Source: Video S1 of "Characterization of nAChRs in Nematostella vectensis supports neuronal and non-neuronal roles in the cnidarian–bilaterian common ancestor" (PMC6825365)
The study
The authors study acetylcholine receptors in the sea anemone Nematostella vectensis. They add acetylcholine, nicotine or blocking drugs to living polyps, film them and score tentacle and body-column movements.

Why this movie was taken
It is the vehicle control for the drug additions. A group of polyps lies in a concave depression slide, with no drug and no fluorescent marker; animals look dark on a bright background. Polyps were left to relax, filmed for a baseline (1 min in the general protocol), then Nematostella medium (1/3X artificial seawater) was added in the same volume as a drug stock. The on-screen text 'Nematostella Growth Media +' marks the addition. Red and magenta arrows were added by the authors to point out example animals. Single view, 1x magnification, stated 7 frames per second (unclear whether recording or playback); many frames are repeats. No clock or scale bar is seen in the supplied frames. Polyp age is not stated for this file; related experiments used 3-month-old polyps.

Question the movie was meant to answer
What do the tentacles and bodies of the polyps do before and after plain medium is added?

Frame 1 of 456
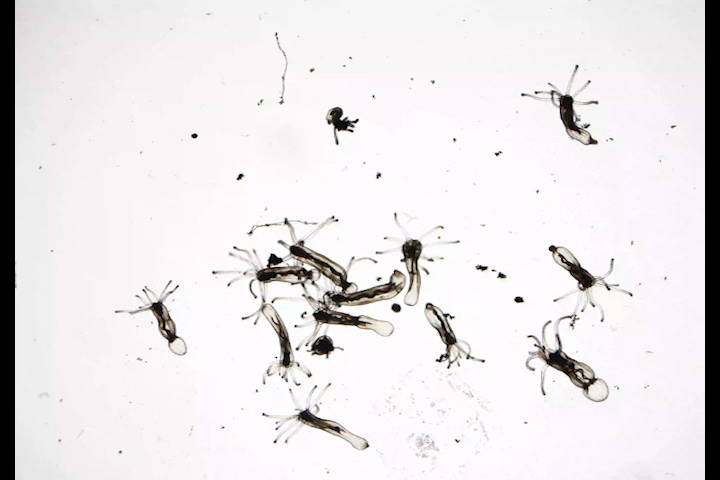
Each polyp is a water-filled tube with one mouth, ringed by hollow tentacles, and an aboral bulb, the physa. Two epithelia sandwich a thin mesoglea, and both carry muscle. From other work (PMC4088927), the longitudinal muscle that shortens the tentacles lies as separate cells at the base of the ectoderm, while the column's muscles are gastrodermal epithelial cells: retractor and parietal muscles along the eight mesenteries shorten the column, and circular muscle narrows it. All work against enclosed water, so relaxed animals stand long and inflated, while contracted ones become short and dense. A nerve net coordinates these muscles, and the study asks whether acetylcholine receptors influence their contraction. This control tests whether adding fluid, with its flow and touch, is enough to trigger movement.

Most polyps are now relaxed: their tentacles are spread, long and translucent, and the pharynx and mesenteries show as a dark core inside clear body walls. Several, including the isolated animal beside the cluster, have a narrow waist above a ballooned, clear physa, which suggests circular muscle squeezing water aborally, perhaps as part of a peristaltic wave; one frame cannot show whether it travels. Relaxation is not uniform. One polyp away from the cluster is curled, with stubby, dark tentacles, and probably contracted. A round, dark one at the cluster's edge is either contracted or seen end-on.

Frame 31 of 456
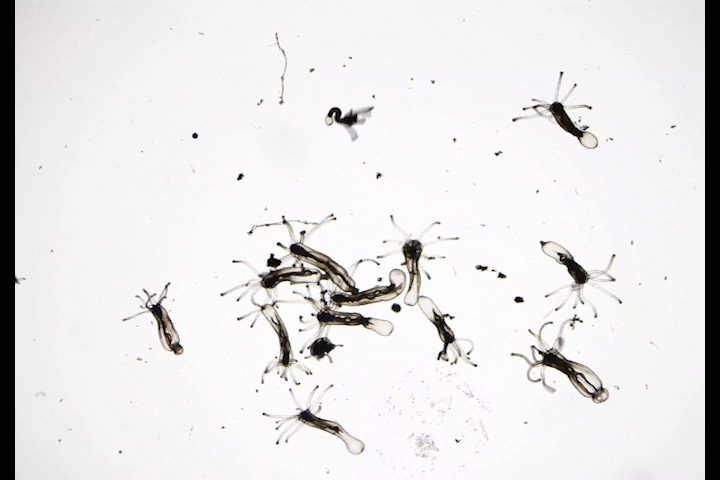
Circular gastrodermal muscle is driving slow peristaltic waves toward the aboral end, so the waists described earlier do travel. In the isolated polyp beside the cluster and the large one on the opposite side, the constriction moves steadily into the physa, reducing its balloon to a small bulb. The column behind widens and clears, so water probably slips back through the narrowed ring as the muscle behind it relaxes.

Other polyps are at an earlier phase: three away from the cluster's core inflate a clear physa while the column above it narrows and darkens, probably pushing water aborally. Neighbours are out of step and no addition label has appeared, which points to each animal's own rhythm; whether nerves or muscle set it cannot be seen here.

Tentacles mostly stay long and make small bends. The curled polyp stays bent, but its tentacles blur late in the interval, indicating a quick swing, so it is responsive rather than inert.

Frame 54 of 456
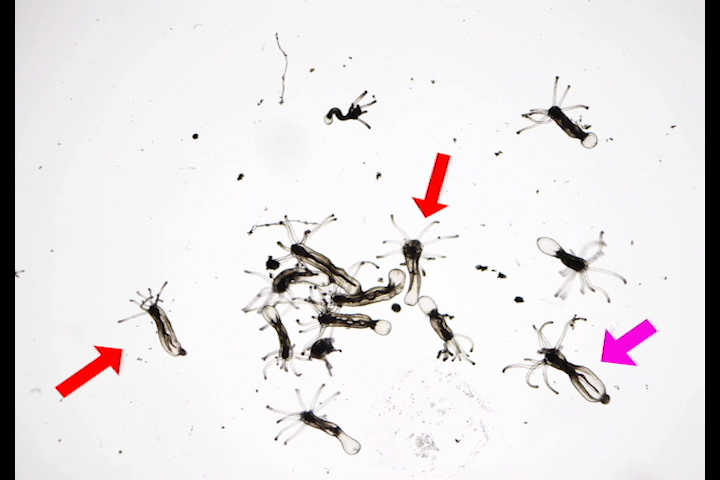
Circular muscle is finishing one peristaltic wave in some polyps as the next begins. In the large polyp marked by the magenta arrow, the physa bulb closes to a small dark tip while a new waist forms at mid-column, between a narrowed oral half and a wide, clear aboral half. The isolated polyp's physa is also squeezed to a dark tip. Several animals that had inflated physae, in and around the cluster, now have smaller, rounder ones as the ring advances into them, still out of step.

A faster movement interrupts this in one cluster polyp: late in the interval its oral end draws back and sideways, its column arches and its tentacles blur. Probably its mesentery muscles shortened unevenly; contact with a neighbour could have triggered it, but so could spontaneous activity. The red-arrowed polyp in the cluster barely changes, keeping its tentacles extended. With no addition label yet, both slow waves and brief twitches belong to the baseline.

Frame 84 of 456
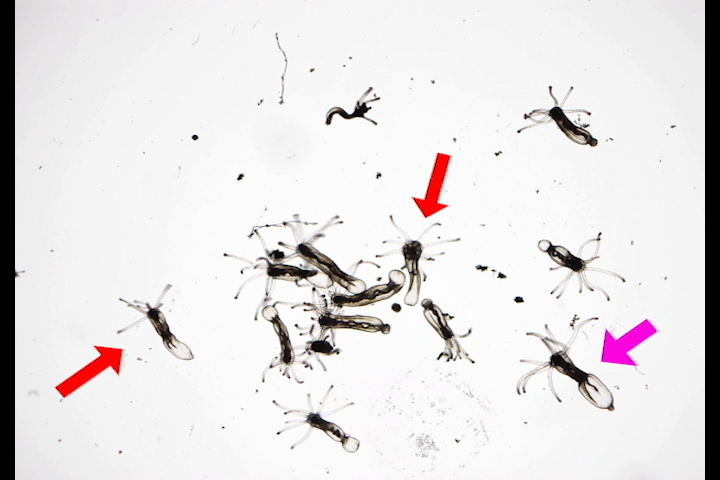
Circular muscle has carried the isolated polyp through the turn of its cycle. The physa, squeezed to a dark tip before, refills into a clear bulb while the column above narrows, so the next wave is probably pushing water into it. In the magenta-arrowed polyp, the mid-column waist has moved aborally, shortening the clear chamber ahead of it. Elsewhere the wave is ending: the most distant polyp's physa closes to a dark tip, those of the horizontal cluster polyp and the cluster-edge polyp beside it shrink to small, darkening bulbs, and the lone far-side polyp's is down to a small, still clear balloon. Even the curled polyp loses its small clear bulb, so its circular muscle is probably active despite its contracted look.

The arched cluster polyp straightens quickly and spreads its tentacles, still long, so its bend was a reversible, probably one-sided contraction rather than a full withdrawal. Its large neighbour then shifts its oral end and tentacles; contact is possible but unproven. No addition label has appeared, so this is still baseline activity.

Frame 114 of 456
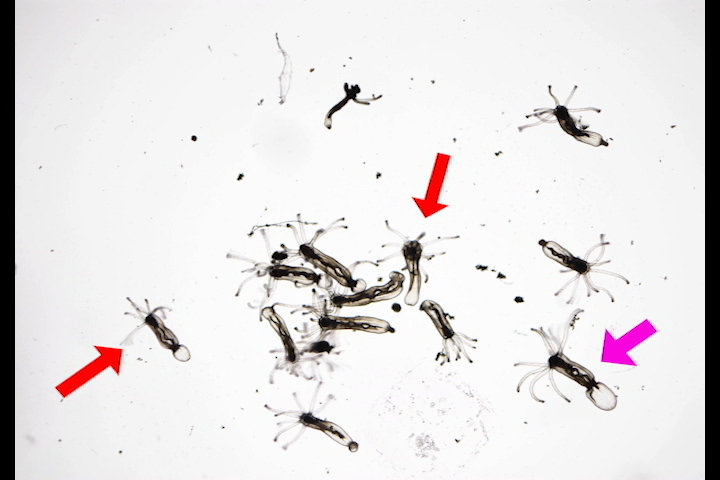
Circular muscle is still driving each polyp's slow wave at its own phase. In the magenta-arrowed polyp and the red-arrowed one outside the cluster, the ring tightens as it moves aborally, rounding the water-filled end into a sharply necked balloon while the column behind widens. In the lone polyp on the far side, the physa closes to a dark tip; in the most distant one, a clear chamber reopens above its tip, so another wave is probably beginning.

The curled polyp straightens, its physa clears slightly, and its oral end then swings quickly with its tentacles bunched, probably by uneven longitudinal contraction.

Late in the interval, tentacles of several separate polyps shift or blur together, as does a loose thread that has no muscle. Water movement is therefore a likely shared cause, perhaps from the approaching addition, although no label shows yet. Columns do not shorten in unison, so this is tentacle displacement, with some possible active bending, rather than group withdrawal.

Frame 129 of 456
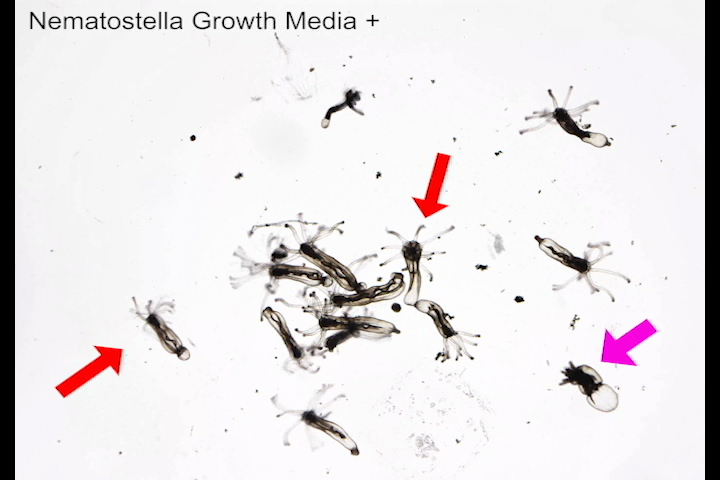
The magenta-arrowed polyp has withdrawn: its long tentacles become dark stubs and its column, from mouth to ring, shortens by roughly 40%. It was still extended when the addition label appeared and is contracted in the very next image, far faster than its peristaltic ring, which needed several images to close the physa. Tentacle longitudinal muscle and mesentery retractors probably contracted together through the nerve net. Its physa was already ballooned behind the ring and now swells by about half in outline area, so the shortening column is probably pushing water into it. Since the medium carries no drug, flow or touch is a likely trigger, though spontaneous contraction is possible.

Most other polyps, including the central red-arrowed one, keep long tentacles, so the disturbance does not force a group withdrawal. Blurred tentacles and drifting debris support water movement. The dark animal at the cluster's lower edge swings beneath its neighbour, either carried by flow or bending actively. Circular muscle keeps working: the isolated red-arrowed polyp's physa shrinks to a small bulb, while the most distant polyp's clear aboral chamber swells.

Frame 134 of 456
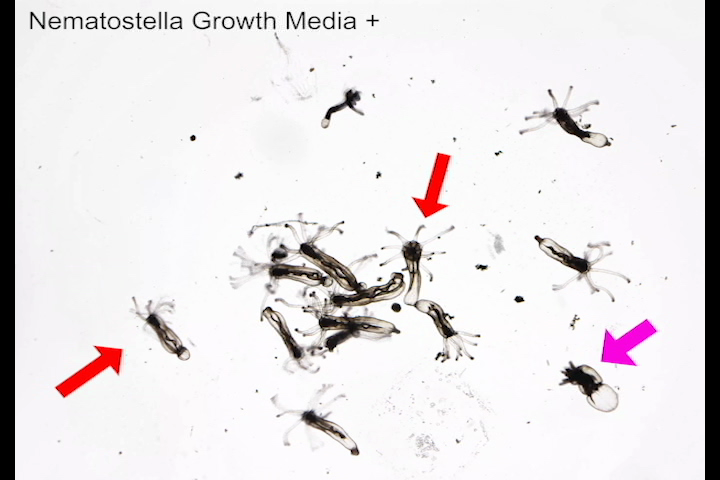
This interval adds no new moment: one image of the polyps is repeated throughout. The magenta-arrowed animal is therefore shown in the withdrawn state it had just after the medium arrived, with stubby, dark tentacles, a shortened column and a ballooned physa, and its neighbours, including both red-arrowed polyps, with extended tentacles.

The stillness says nothing about physiology. It cannot show that the contraction is being actively sustained, that the peristaltic waves have paused, or that no second animal will withdraw. Whether the withdrawn polyp re-extends in plain medium is still open. Re-extension would suggest a transient response or a spontaneous contraction, and it would probably be slower than the withdrawal, because longitudinal muscle must relax while enclosed water is moved back into the tentacles and column.

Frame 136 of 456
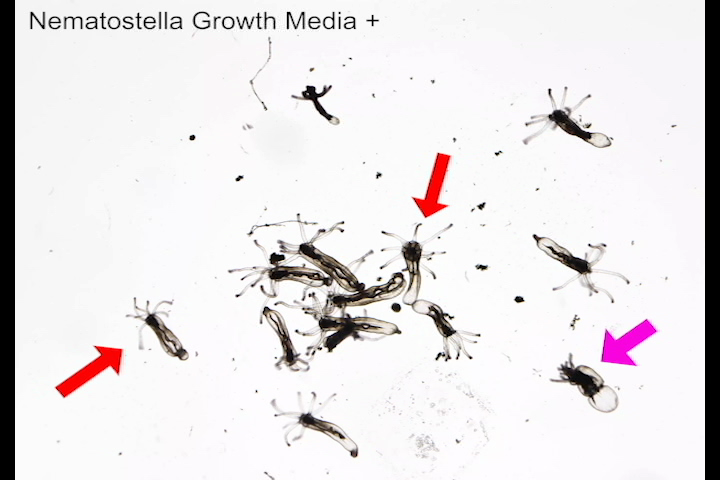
The disturbance from the added medium seems to be settling, and most polyps have ridden it out without withdrawing. Tentacles that were blurred in the cluster and in the isolated red-arrowed polyp are now sharp and still long, so their longitudinal muscle stayed largely relaxed while water moved them.

The small, dark polyp that was curled earlier has shifted, and its physa has swung to the opposite side. A loose thread nearby moved too, so flow probably carried the animal, although its straighter column allows some active bending. Its tentacles remain short and dark.

The magenta-arrowed polyp is still contracted, but its stubs look slightly more separated, possibly the start of relaxation, and its swollen physa begins to shrink. Peristalsis has not paused: the isolated polyp's physa closes toward a dark tip, while the most distant polyp's tip opens into its clear chamber. All of this comes in a single new image, so the flow dies away quickly compared with a peristaltic wave.

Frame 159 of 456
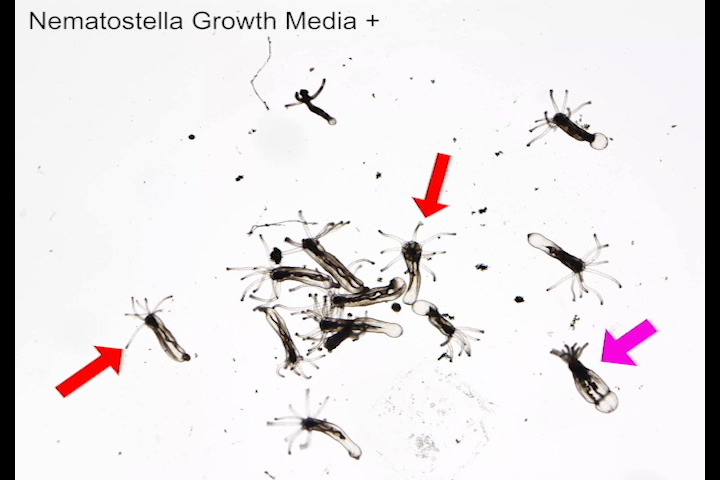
The magenta-arrowed polyp is recovering in plain medium, so its withdrawal was transient. Its column lengthens and clears over the interval, far more slowly than it shortened, as expected if mesentery muscles relax and water refills the column. The tentacles splay but remain short and dark, so their longitudinal muscle probably relaxes later or they refill last. Its waist has also moved aborally, shrinking the physa balloon; the same ring may be pushing water back into the column.

One upper cluster polyp swings its oral end quickly and returns, with its tentacles still long. Only this animal and the clump beside it blur, so an active, one-sided contraction is likelier than flow across the slide. It resembles the baseline twitches.

Peristalsis continues out of step. The most distant polyp's chamber rounds into a necked balloon, while the dark tips of the lone far-side polyp and the horizontal cluster polyp reopen into clear physae, starting new cycles.

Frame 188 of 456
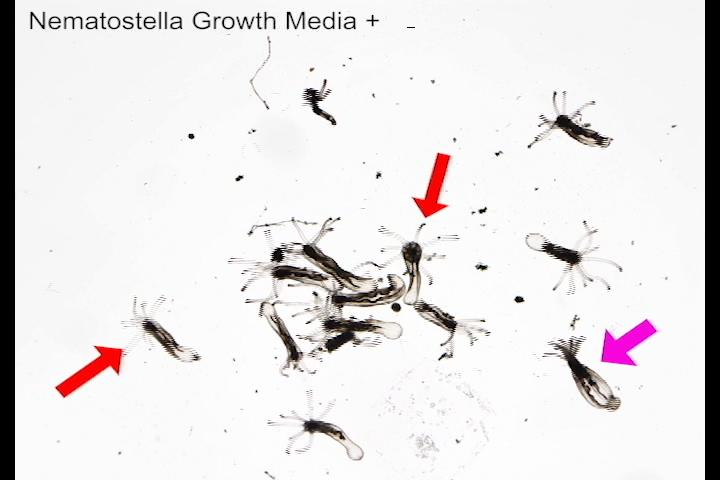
The magenta-arrowed polyp keeps recovering in plain medium. Its tentacles lengthen and fan out from dark stubs, probably as their longitudinal muscle relaxes and water refills them, though they are still shorter and denser than before the addition. This supports tentacles recovering after the column. Its peristaltic ring also advances, reducing the physa balloon to a small terminal bulb while the column behind widens.

Elsewhere the cycles continue out of step. The most distant polyp's balloon and the small, previously curled polyp's bulb are squeezed to dark tips, and the polyp at the cluster's edge loses most of its rounded physa. Meanwhile the isolated red-arrowed polyp's dark tip reopens into a clear chamber. The small polyp also swings its oral end and bunches its tentacles, probably by uneven longitudinal contraction.

The simultaneous striping is interlacing between successive images, not a shared twitch. Because the debris stays sharp and in place, the polyps are probably moving themselves. Unmarked neighbours and the central red-arrowed polyp keep long tentacles, so no delayed group withdrawal follows.

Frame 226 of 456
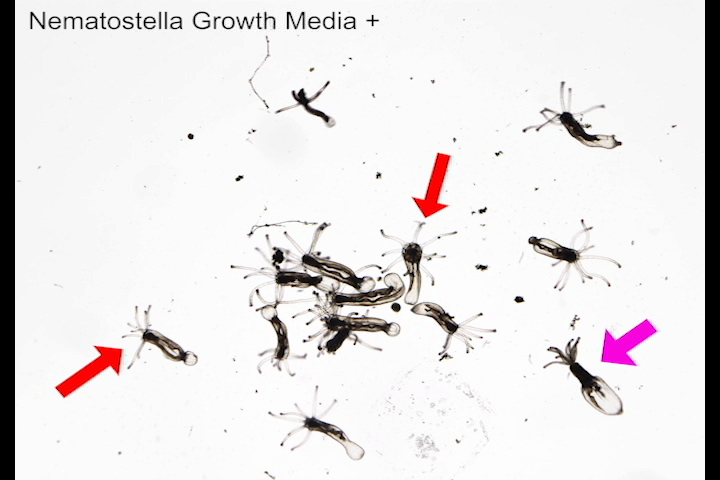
The magenta-arrowed polyp has resumed full peristaltic cycles in plain medium. Its ring closes the terminal bulb to a dark tip; then the aboral half refills into a large clear balloon as the oral half narrows and darkens, probably because circular muscle is pushing water aborally. Its tentacles are more separated but still short and thick, so its longitudinal muscle probably retains some tone.

The small, previously curled polyp also loosens, extending and spreading several dark tentacles and reopening a clear physa bulb. Other cycles remain out of step: the lone far-side polyp's physa necks off and closes to a dark tip, while the isolated red-arrowed and horizontal cluster polyps are left with small bulbs.

Late in the interval, a polyp at the cluster's edge bends its column quickly and stays bowed with its tentacles long, probably from one-sided longitudinal contraction. Its neighbour moves simultaneously, so contact could be trigger or consequence. Elsewhere, tentacles stay extended; no group response appears.

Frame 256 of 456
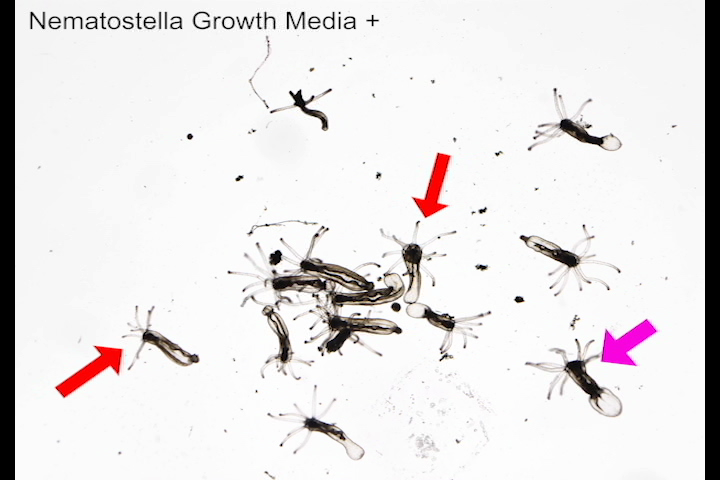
The magenta-arrowed polyp largely completes its recovery in plain medium, and the last step is fast. Its tentacles stay bunched and thick at first, then blur in a quick sweep and come to rest as a wide fan of longer, thinner, clearer tentacles, while the narrow oral end broadens. The residual longitudinal tone probably fell as water returned orally. The sweep itself was probably active bending, since neighbours did not move with it. Meanwhile its ring moves aborally, rounding the large clear chamber into a smaller, necked balloon and perhaps helping to return water through the column.

Peristalsis continues out of step. The physae of the isolated red-arrowed, horizontal and upper cluster polyps, and of the small, previously curled one, close to dark tips. In contrast, the most distant polyp's tip opens into a necked balloon, and the polyp at the cluster edge below the central red arrow forms one too. The central red-arrowed polyp keeps its tentacles long with only small bends, so the medium has produced no lasting withdrawal.

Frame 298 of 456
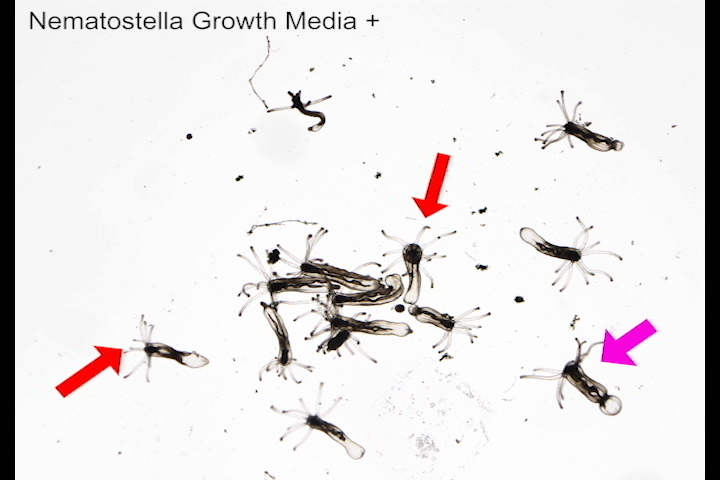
Circular muscle keeps most polyps cycling in plain medium, and several animals pass from one wave to the next. In the magenta-arrowed polyp, the ring travels aborally and tightens the large physa chamber into a small, necked balloon while the column behind it widens. Its tentacles regroup and bend but stay long, so its recovery holds and no second withdrawal follows. The most distant polyp and the cluster-edge polyp below the central red arrow lose their necked balloons, leaving a small bulb and a dark tip respectively.

Meanwhile the dark tips of the isolated red-arrowed, lone far-side, horizontal cluster and small, previously curled polyps reopen. In the isolated animal this is gradual, as its oral half narrows and darkens, consistent with water being pushed aborally again.

The rhythm is not universal. The unmarked polyp lying apart beyond the dark animal holds a clear, open physa almost unchanged, with no ring crossing it, so its circular muscle appears to be resting although its tentacles stay long. The central red-arrowed polyp also shows no clear wave, and its tentacles bend only slightly. One upper cluster polyp makes a brief, quick movement early on and then settles with its tentacles still long, a twitch like those at baseline.

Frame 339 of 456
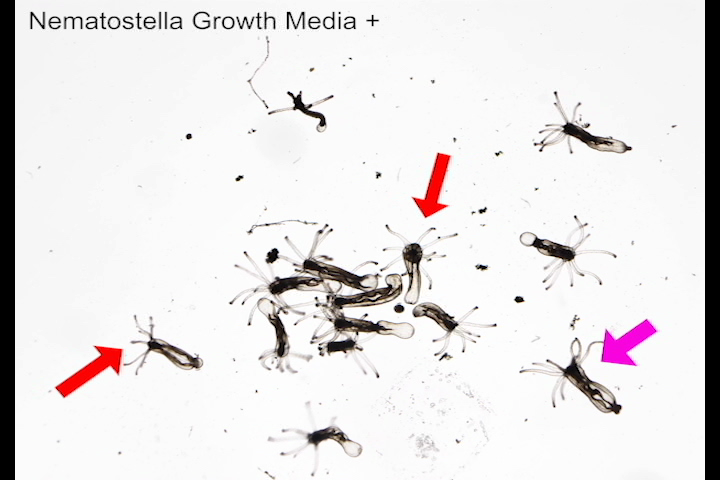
Circular muscle keeps most polyps cycling, each at its own phase. In the isolated red-arrowed polyp, the ring necks the physa into a balloon and squeezes it almost shut while the column widens and clears, so water probably slips back orally. The magenta-arrowed polyp closes its balloon to a dark tip; its tentacles make one quick sweep but stay long, so recovery holds. The most distant polyp's small bulb closes, then a clear chamber opens above it. The lone far-side polyp forms a necked balloon, and two cluster-edge polyps reopen closed tips.

The dark, compact animal at the cluster's lower edge turns and shows progressively longer tentacles, while its column stays short and opaque. Its tentacle longitudinal muscle is probably relaxing before its mesentery muscles, although rotation may exaggerate this.

Late on, the unmarked polyp lying apart beyond the dark animal, whose physa had stayed open without waves, becomes active again: its column shortens, then quickly arches with its tentacles still extended, probably by mesentery muscles contracting unevenly. No neighbour touches it, so contact is not needed for such movements.

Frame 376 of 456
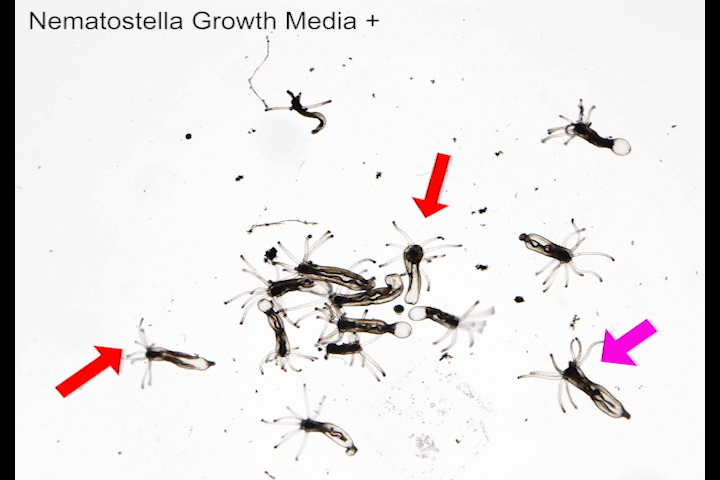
Longitudinal muscle now produces a partial withdrawal in the most distant polyp, long after the medium was added. Its tentacles sweep and blur, then its oral end draws toward the physa, leaving a shorter, darker column and bunched, shorter tentacles. Neighbouring polyps and debris nearby do not move with it, so flow is unlikely and the contraction is probably spontaneous. This weakens my earlier reading that the medium probably triggered the magenta-arrowed polyp's stronger withdrawal; timing alone cannot settle that.

The ring had already necked off a round, clear physa as part of this polyp's wave before its oral end drew in, so the balloon is not produced by the withdrawal, though the ring probably keeps water there while the column shortens. The same order held in the magenta-arrowed animal. Elsewhere, rings squeeze the physae of the lone far-side, upper cluster and small, previously curled polyps to dark tips, while the isolated red-arrowed animal reopens a clear chamber above its tip.

The arched polyp's bend proves transient: its column largely straightens with its tentacles still long, and a ring now closes its physa, so its peristalsis has restarted. The central red-arrowed polyp stays extended, and the magenta-arrowed one does not withdraw again.

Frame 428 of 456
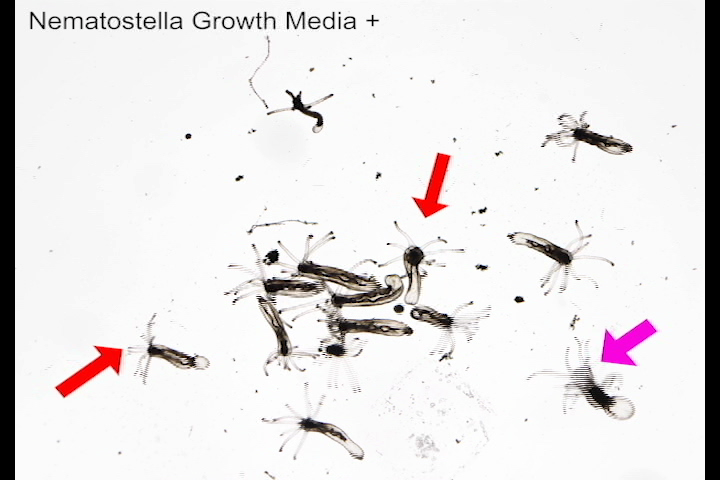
The magenta-arrowed polyp contracts quickly again, well into the drug-free period. It first refills a clear aboral chamber, which the ring necks off with its tentacles long. Then its tentacles sweep and bunch, and its column shortens and darkens ahead of the round, clear physa. Mesentery and tentacle longitudinal muscles probably shorten together while the physa holds displaced water. Merged images hide how far the tentacles withdraw. As before, the contraction begins when the physa is already ballooned. With no new addition, spontaneous activity becomes a stronger explanation for the first withdrawal, though the medium is not excluded as that trigger.

Peristalsis continues out of step: rings squeeze the balloons of the horizontal cluster polyp and the most distant polyp to dark tips. The distant animal's column clears and widens, but its tentacles stay bunched, so they again lag behind the column. The isolated red-arrowed polyp fills a chamber, then narrows it to a small bulb. The central red-arrowed polyp keeps its tentacles extended, so there is still no group withdrawal.

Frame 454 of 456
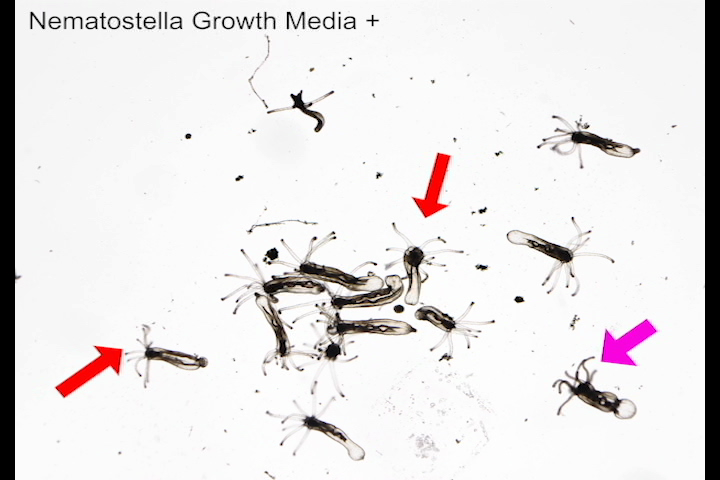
The magenta-arrowed polyp completes its second withdrawal and is already recovering. Its tentacles and column first pull into a dark, compact mass behind a large, clear physa, so the withdrawal hidden by striping was substantial. The tentacles then sweep and lengthen into curled, still dark fingers while the column extends and clears. The physa balloon shrinks meanwhile, so stored water probably returns orally as longitudinal muscle relaxes. Tentacles and column now recover together, so tentacles need not lag as strictly as I inferred from the first episode.

The most distant polyp's tentacles also lengthen and separate, making its partial withdrawal transient. Peristalsis stays out of step: the physae of the isolated red-arrowed polyp and the small, previously curled one close to dark tips, while the lone far-side polyp's tip reopens into a clear chamber.

The central red-arrowed polyp remains extended. Plain medium thus leaves slow waves and reversible individual contractions, without sustained or group withdrawal.

